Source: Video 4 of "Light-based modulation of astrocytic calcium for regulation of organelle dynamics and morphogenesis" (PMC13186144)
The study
The authors expose cultured primary rat cortical astrocytes to mercury lamp light, image calcium and organelles live, and ask how calcium relates to organelle movement and process growth.

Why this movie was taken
It is part of the tests of where calcium signals come from. Astrocytes express the calcium sensor GCaMP6f (green, brighter when calcium rises). Top row: DMSO, the vehicle control. Bottom row: 2-APB (100 µM, 2 h), an inhibitor of IP3 receptors, the calcium release channels of the ER. Columns are marked "-" and "+", most likely without and with lamp illumination; the caption describes the layout differently, so this is not certain. The lamp protocol is probably the longer, stronger one (10 s, 44–46 mW, excitation 450/50 nm). Airyscan Fast imaging, one frame per 0.5 s, played at 20 frames/s; the printed clock runs from 0 to 60 s. Scale bars 5 µm.

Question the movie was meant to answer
How does the GCaMP6f signal behave over time in each of the four panels, where in the cells, and does it differ between columns and between DMSO and 2-APB?

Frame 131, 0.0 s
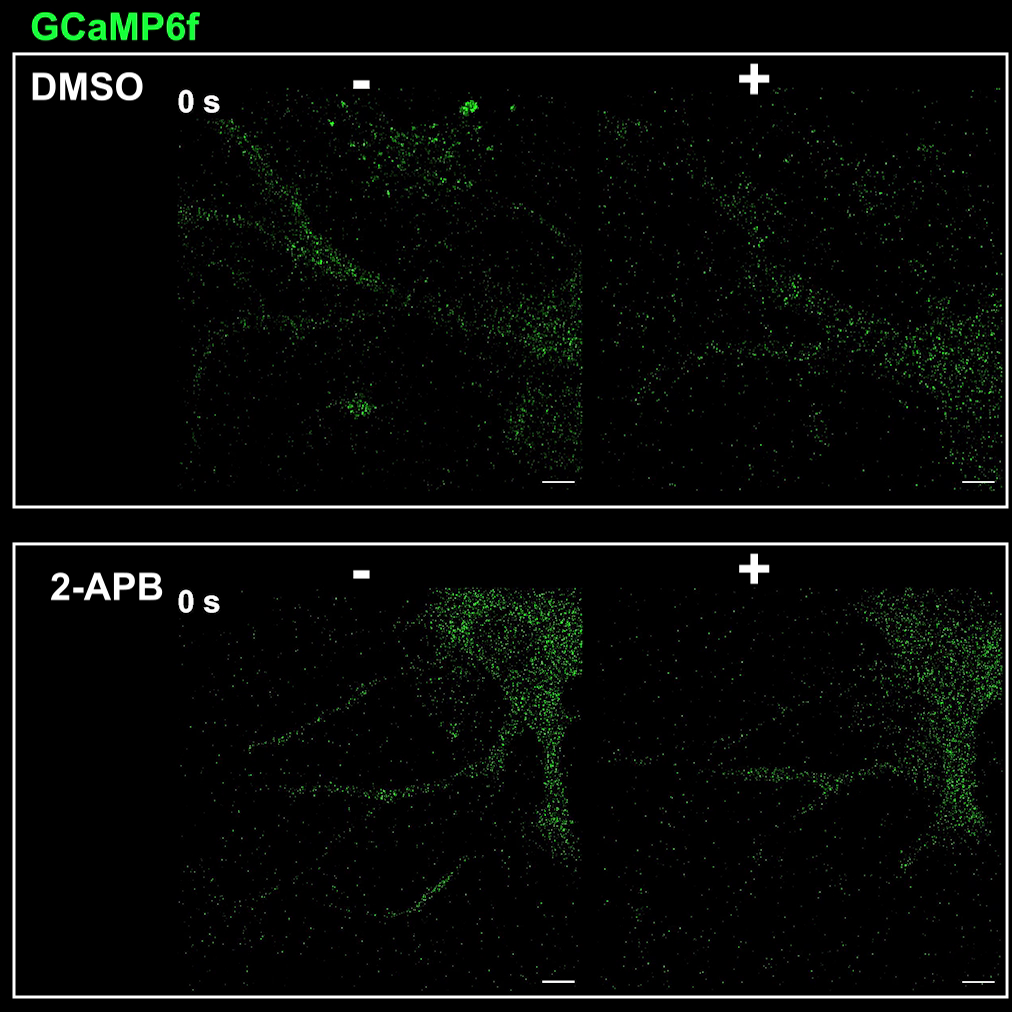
These cultured astrocytes have a cell body that tapers into branching processes, and GCaMP6f reports free calcium in both. Astrocytes normally keep cytosolic calcium low by pumping it into the ER and out across the plasma membrane. When Gq-coupled signalling makes IP3, IP3 receptors open and ER calcium escapes. Each release can sensitise neighbouring receptors, so local events may spread as waves, while mitochondria and entry across the plasma membrane can also shape the signal. The opening titles call this part resting calcium, with lamp-induced global calcium to follow. The "−/+" marks therefore hardly mean unlit/lit; most likely they show each cell before and after its 2 h treatment, as the caption of companion Video 3 says of the same layout. Only 2-APB "+" would then contain the drug, which also affects store-operated entry, SERCA and some TRP channels (PMC7767506).

At the start, all four panels look close to rest: GCaMP6f is dim and grainy, near the photon limit, and follows the cell bodies and thicker processes without a clear wave front. Under DMSO, the "−" panel also has small bright clusters away from the main process, which could be local calcium events, sensor aggregates or parts of another cell. The 2-APB cell bodies look somewhat brighter, but sensor expression and cell thickness could explain that as well as calcium. Within each row the soma and branching pattern match, so "−" and "+" are one cell imaged twice.

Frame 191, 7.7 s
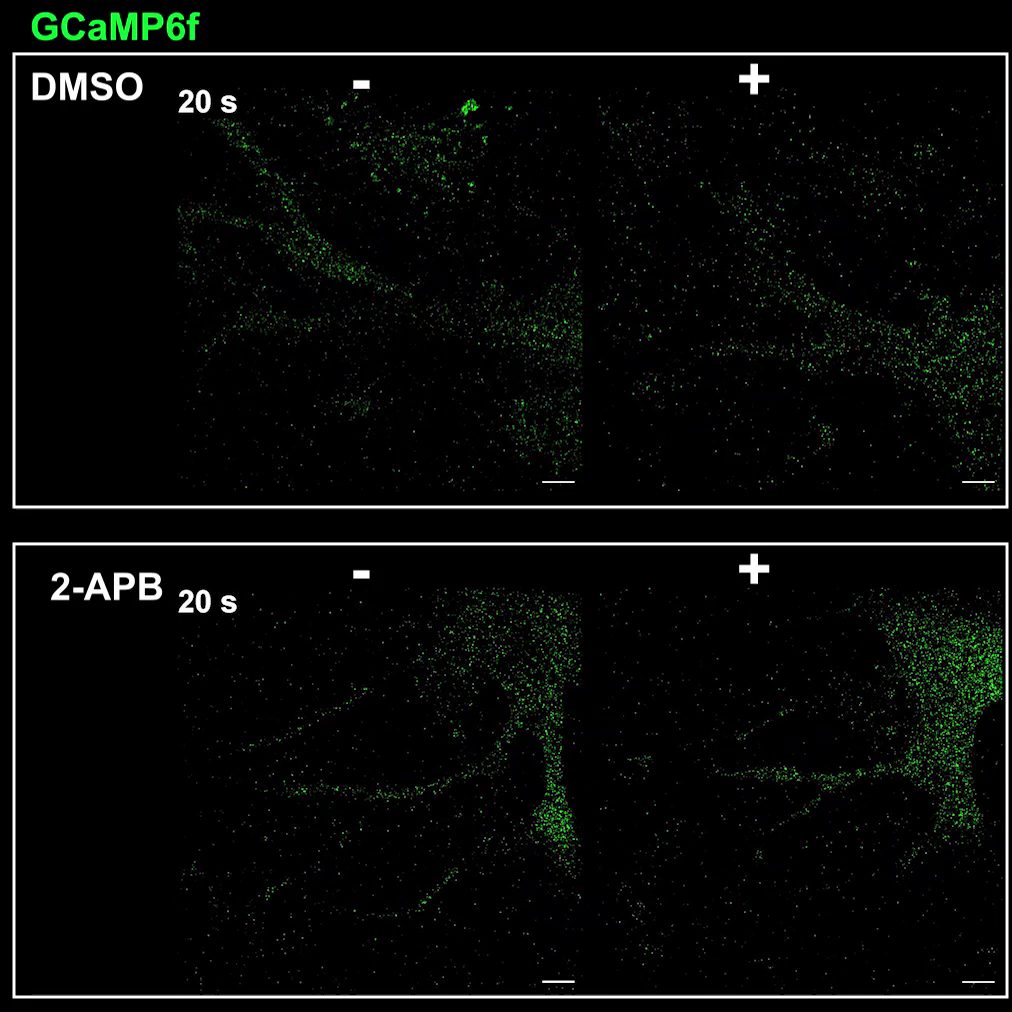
Over these 20 s on the printed clock, the resting astrocytes produce calcium transients confined to individual processes. In DMSO "+", one side branch lights up along its length at about 3 s, peaks at 4 s and is near rest by 7 s, while the soma barely changes. In 2-APB "−", the soma first dims by about a third over 5 s, probably the tail of an earlier rise. The swollen end of its thick process then fires at 5 s, with the thick process and a thin branch below joining by 6–7 s. All stay raised through 13 s; the thick process and thin branch are back near rest by 20 s, but the swollen end is still well above it. The soma does not follow, so this calcium probably reaches pumps and buffers before it can recruit release there. If "−" means before treatment, this is the cell's own activity without drug, from IP3 receptors, entry or mitochondria.

The 2-APB "+" soma climbs slowly, about 1.4-fold over the 20 s, without any process event; this could be slow entry, weak leak from stores or slower clearance. In DMSO "−", the lower cluster fades within 2 s, suggesting a brief calcium event, whereas the brightest upper spot persists, favouring aggregated sensor.

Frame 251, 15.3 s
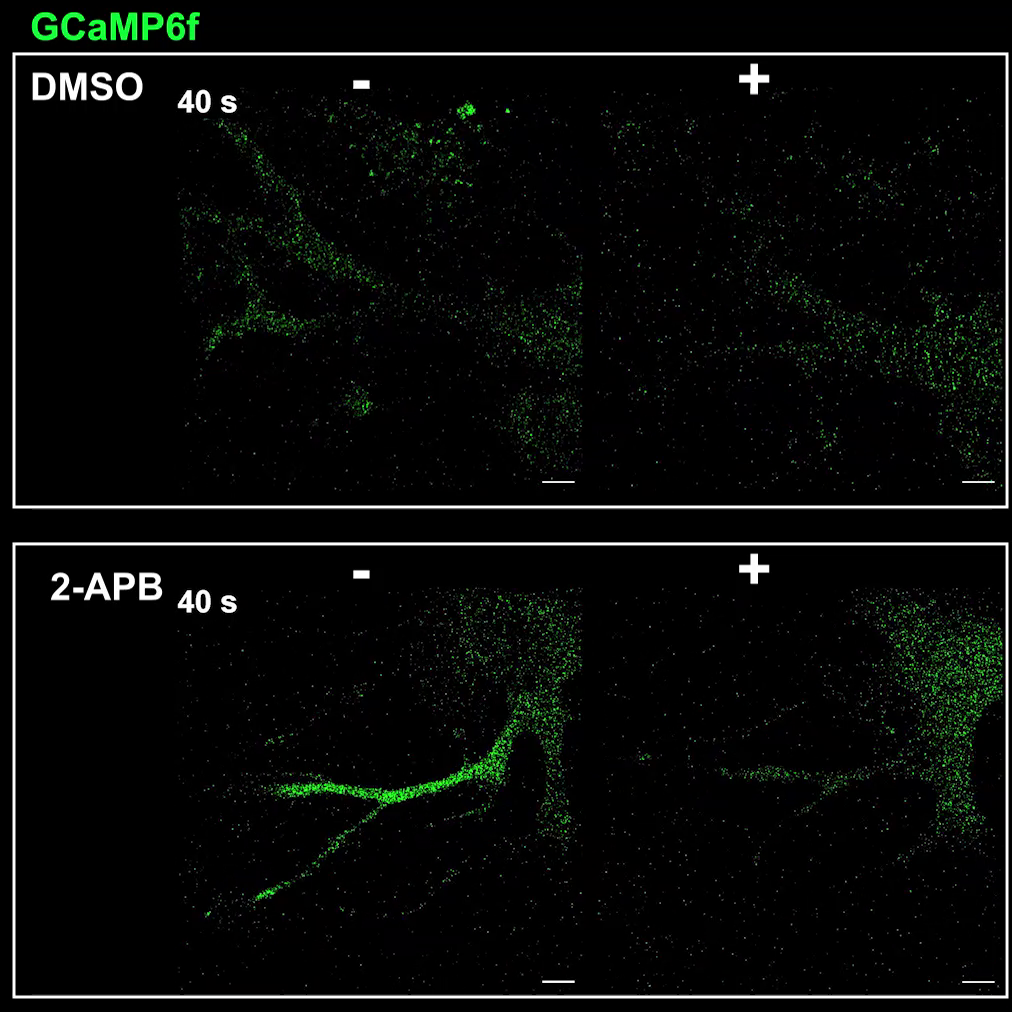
The 2-APB "−" astrocyte now fires its largest transient, and it starts in a branch. The tip of a daughter branch lights up at 27 s, and calcium creeps along about 28 µm of branch to its junction with the long process in 2 s. At 30 s more than 25 µm of that process brightens within one sampled step (under 0.7 s), and the signal reaches the soma junction about 2 s later, then stays high to 40 s with only slight decay. A weak thin-branch signal igniting a much stronger one in the parent process points to regenerative release, probably through IP3 receptors, at many sites nearly at once; the slower last stretch may be carried partly by diffusion. The soma barely brightens, perhaps because its larger volume dilutes the calcium or its stores are not recruited.

In DMSO "−", the side branch flares at 24 s and fades by 27 s, then brightens again from 40 s. A thin process crossing the trunk flashes at 34–35 s as the lower cluster fires, and the cluster fires again near 39 s, so both are sites of repeated local events. DMSO "+" stays quiet. The 2-APB "+" soma dims modestly and its processes stay flat.

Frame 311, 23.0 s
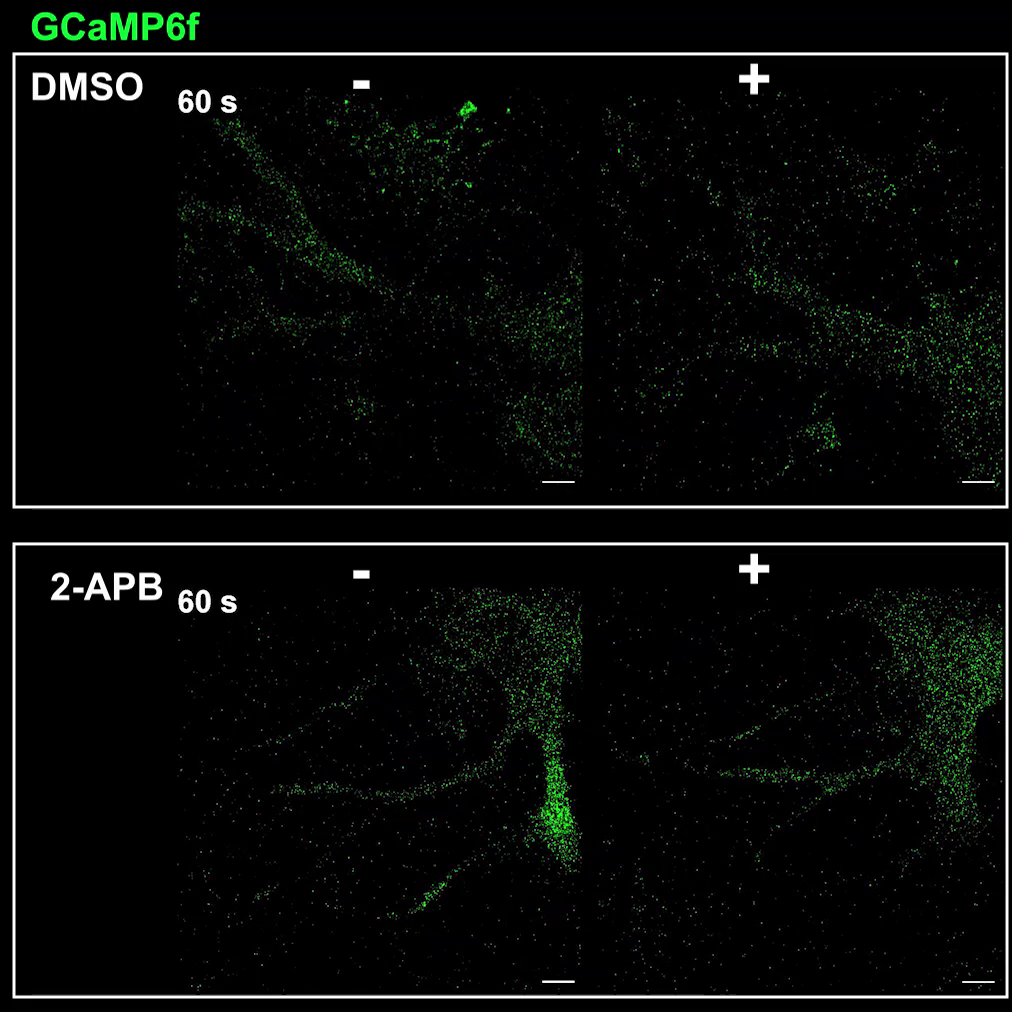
In the 2-APB "−" astrocyte, the large transient ends while the compartment that fired first reactivates. The long process falls from its plateau to near rest between 40 and 46 s, dimming first near the soma, while its daughter branch tip stays bright until about 53 s. The process clears within a few seconds once it starts to fall, so continued release or entry probably held the plateau, and the tip, which also fired first, may have its own source. From 45 s the swollen end brightens again, climbing over more than 10 s and spreading partway toward the soma; the thin branch below follows by 58 s. These process domains fire and recover separately.

In DMSO "−", the side branch peaks near 42 s and fades by about 45 s. DMSO "+" shows a small patch brightening from 59 s. In 2-APB "+" the processes stay flat, but the soma makes a second slow rise, about 1.4-fold to a peak near 46 s, and settles by 55 s. Slow somatic drift without branch transients fits a cell whose regenerative release is blocked while slower entry or leak remains. Large transients appear only in 2-APB "−", but with one cell per treatment this is suggestive, not proof, of a drug effect.

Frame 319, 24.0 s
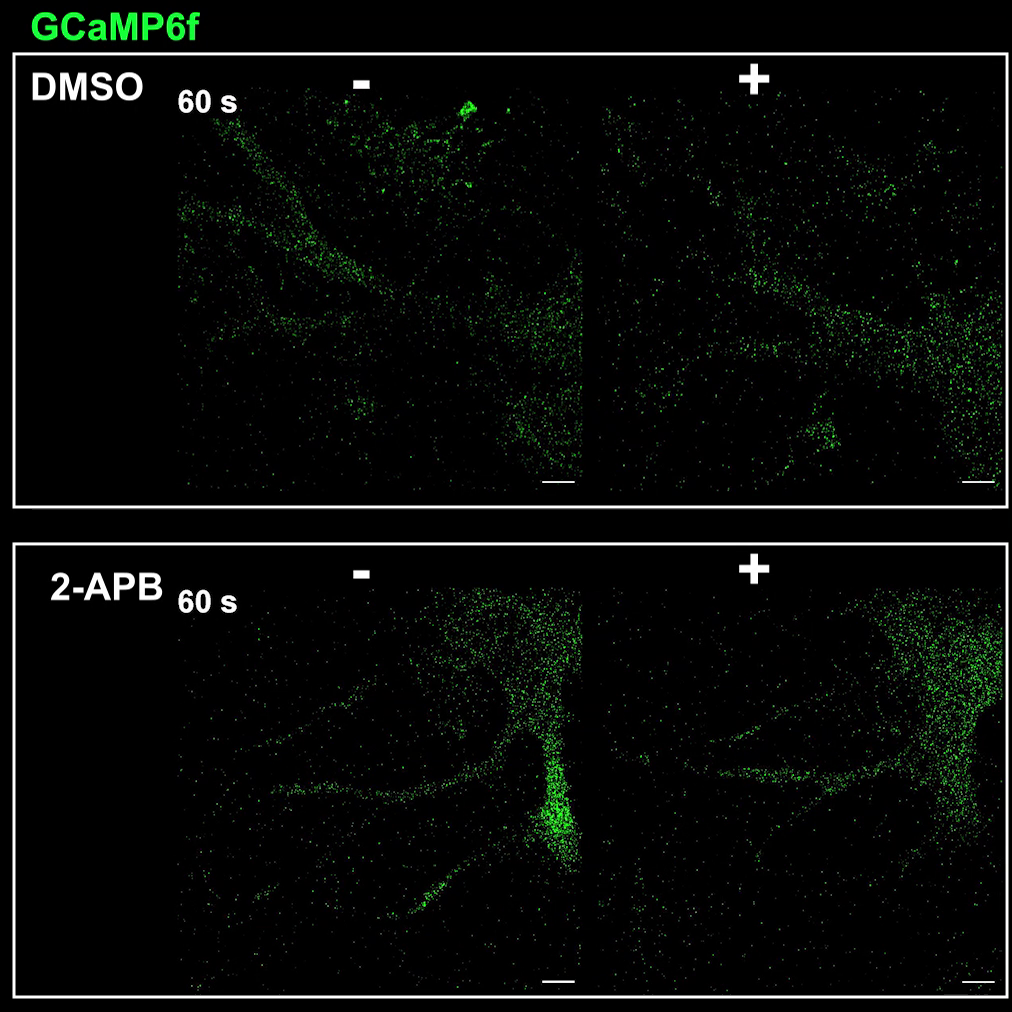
The astrocytes show no new calcium activity here: the clock stays at 60 s and the same speckle pattern persists in every panel, so this is the last recorded image held on screen and not a real plateau. In 2-APB "−", the swollen end and the thin branch below it are still raised when recording stops, so how long this second event lasted, and whether it would have reached the soma, is unknown. The small patch in DMSO "+" is likewise cut off while bright.

Over the full 60 s of resting activity, calcium rose mainly in separate process domains, with little somatic response. On the before/after reading, the DMSO cell has brief branch events in both panels, whereas the second cell has the largest events of all before 2-APB and none in its processes afterwards, only slow somatic drifts. That is the pattern expected if IP3 receptors supply these local events, although 2-APB has other targets, each treatment rests on one cell, and spontaneous activity comes and goes within a minute. The lamp has no part in this comparison.

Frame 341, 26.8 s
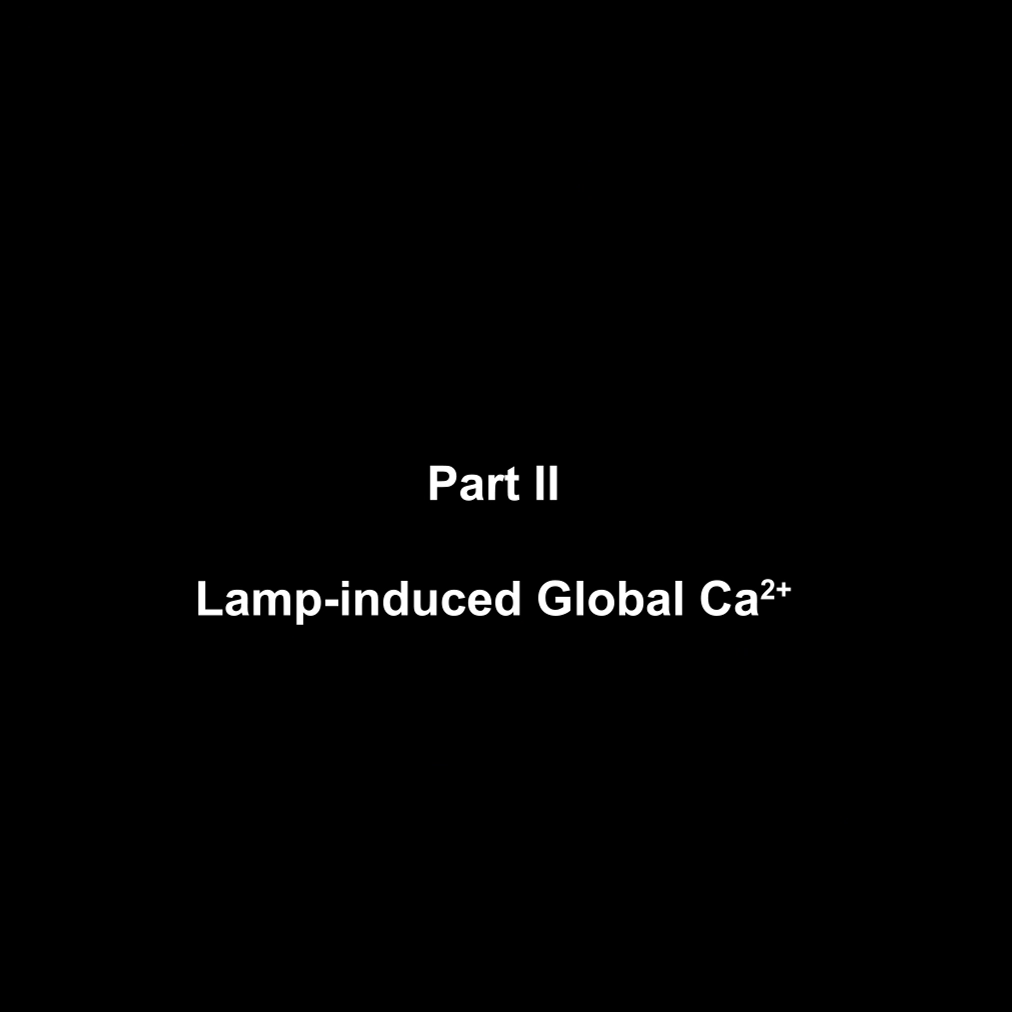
The astrocytes do nothing new here: every panel holds the last 60 s image until a title card announces "Part II, Lamp-induced Global Ca²⁺". The first part was titled resting calcium, so its lack of a cell-wide rise is the unstimulated baseline and not a failure to respond to the lamp. Because the lamp separates the two parts, "−/+" within each part must mark something else, most likely before and after treatment.

The authors' wording separates two kinds of signal. A global rise needs calcium release to recruit neighbouring stores until it fills the soma and processes, which the local transients did not do. In mice lacking IP3R2, other work finds astrocyte calcium activity drastically reduced, with what remains confined to small, isolated microdomains (PMC12293227). If IP3 receptors carry the lamp response, 2-APB should weaken, delay or confine it in the "+" panel of the lower row and leave the other three panels responsive; entry or mitochondrial release could leave it intact.

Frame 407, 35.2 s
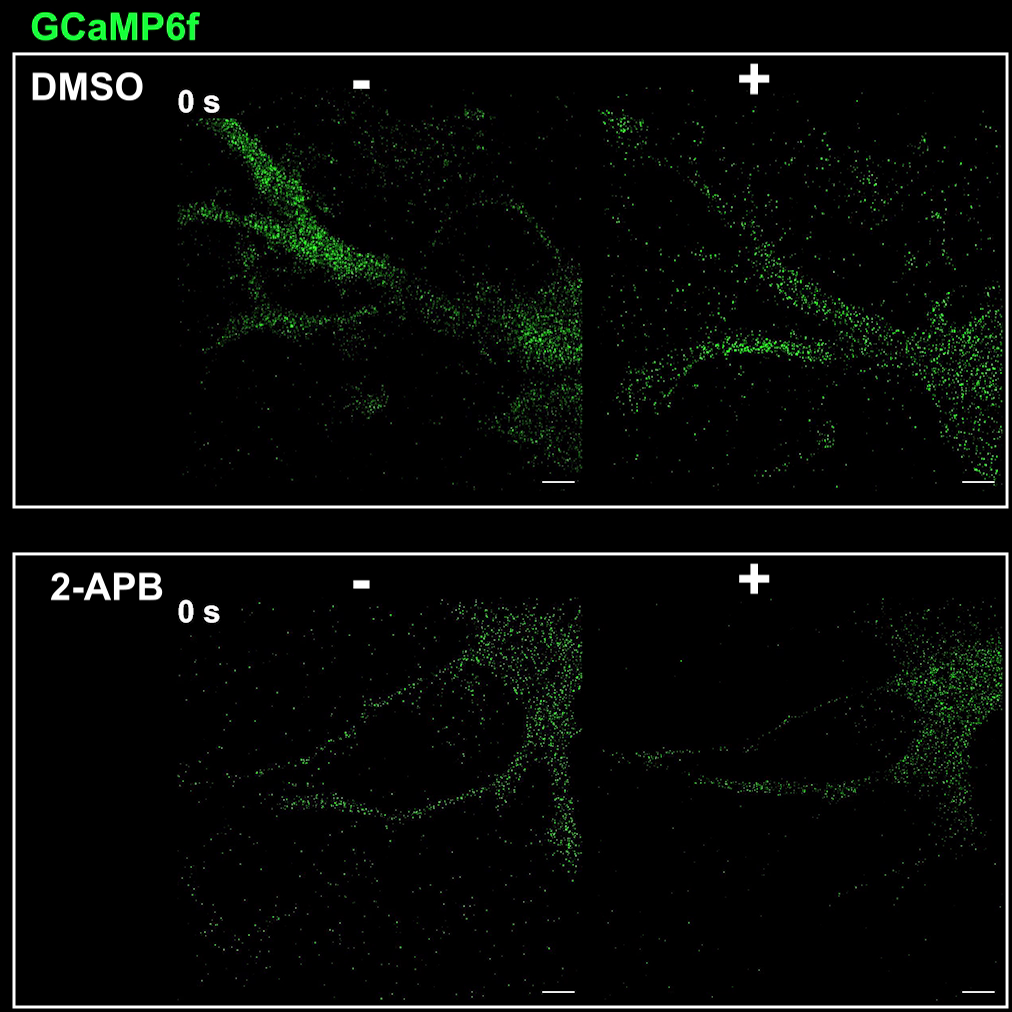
The astrocytes are shown here at the start of the lamp recording, with the clock at 0 s; the lamp pulse itself is not shown, so 0 s may already follow it. The DMSO "−" cell is not uniformly at rest: GCaMP6f is clearly brighter in its converging distal processes, and in the soma, than in the narrow stretch between them. That could be a calcium event already under way, although a thicker process or more sensor would look similar. In DMSO "+", the side branch is brighter than the main process.

Both 2-APB panels are dim, with signal mainly in the soma and faint, thin processes. Each row shows the same cell in both panels, and the same cell as in the resting part, as the matching branches show. If "−/+" means before and after treatment, a lamp-induced global response is expected in both DMSO panels and in 2-APB "−", and the test is whether 2-APB "+" lacks it. The panels start from different brightness and background, so each is best compared with its own 0 s image.

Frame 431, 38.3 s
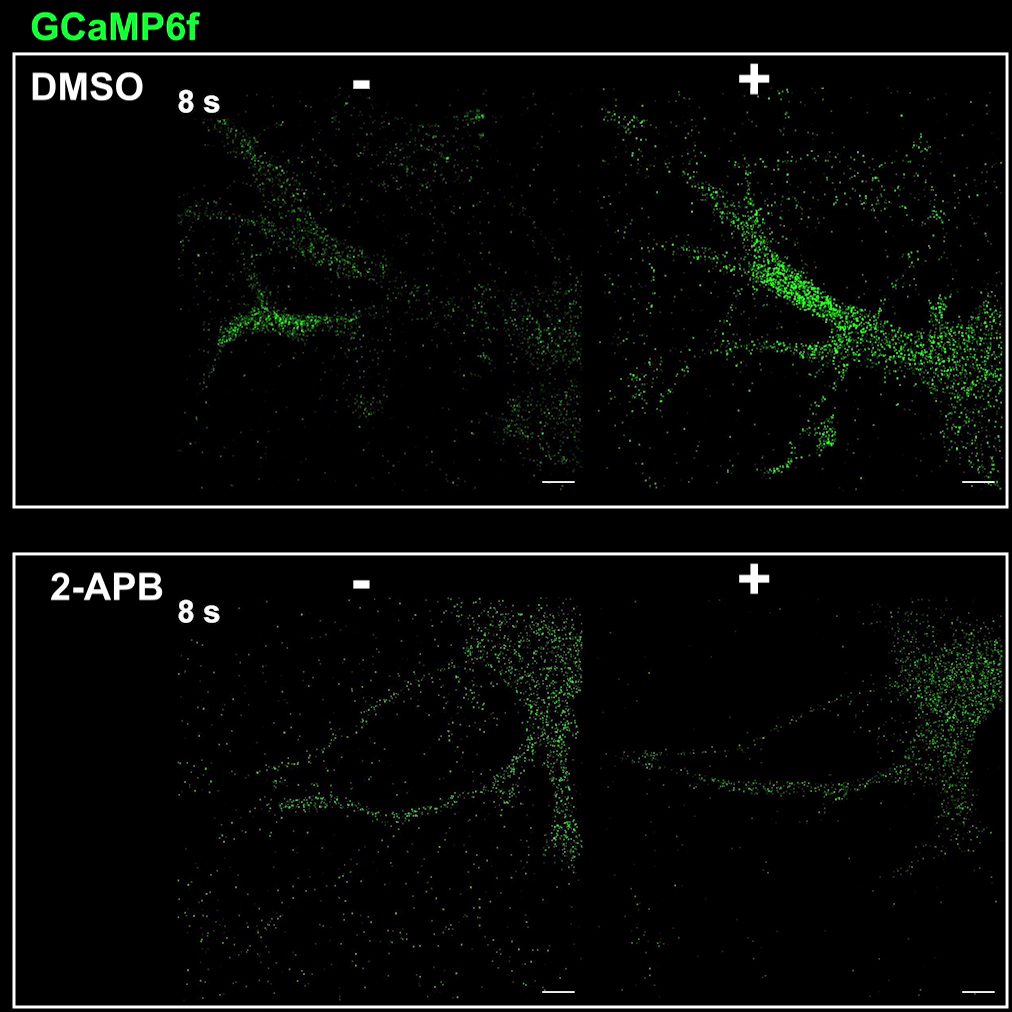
A calcium wave is now travelling through the DMSO "+" astrocyte from the distal process toward the soma. GCaMP6f rises along the outer 25–30 µm of the process almost at once at 4 s, fills the branching region from 6 s, and reaches the process trunk near the soma by 8 s, while the tip has already dimmed. From the outer process inward the front moves at roughly 8–9 µm/s. A front that keeps its pace over tens of micrometres without dying out argues against passive spread and fits regenerative release, probably by IP3 receptors recruiting their neighbours. Daughter branches, including the thin one below, brighten as the wave passes their junctions. The soma has barely risen, so the response is not yet global.

The DMSO "−" soma and lower lobe peak at about 1 s and, with the distal processes, dim over 8 s, so a nearly cell-wide rise was already under way at 0 s; its side branch flares separately at about 2, 5 and 8 s. In 2-APB "−", one thin process fires at 1 s and fades over several seconds, without recruiting the soma. 2-APB "+" stays quiet. If only that panel contains the drug, its silence is the result IP3 receptor dependence predicts, though a later rise remains possible.

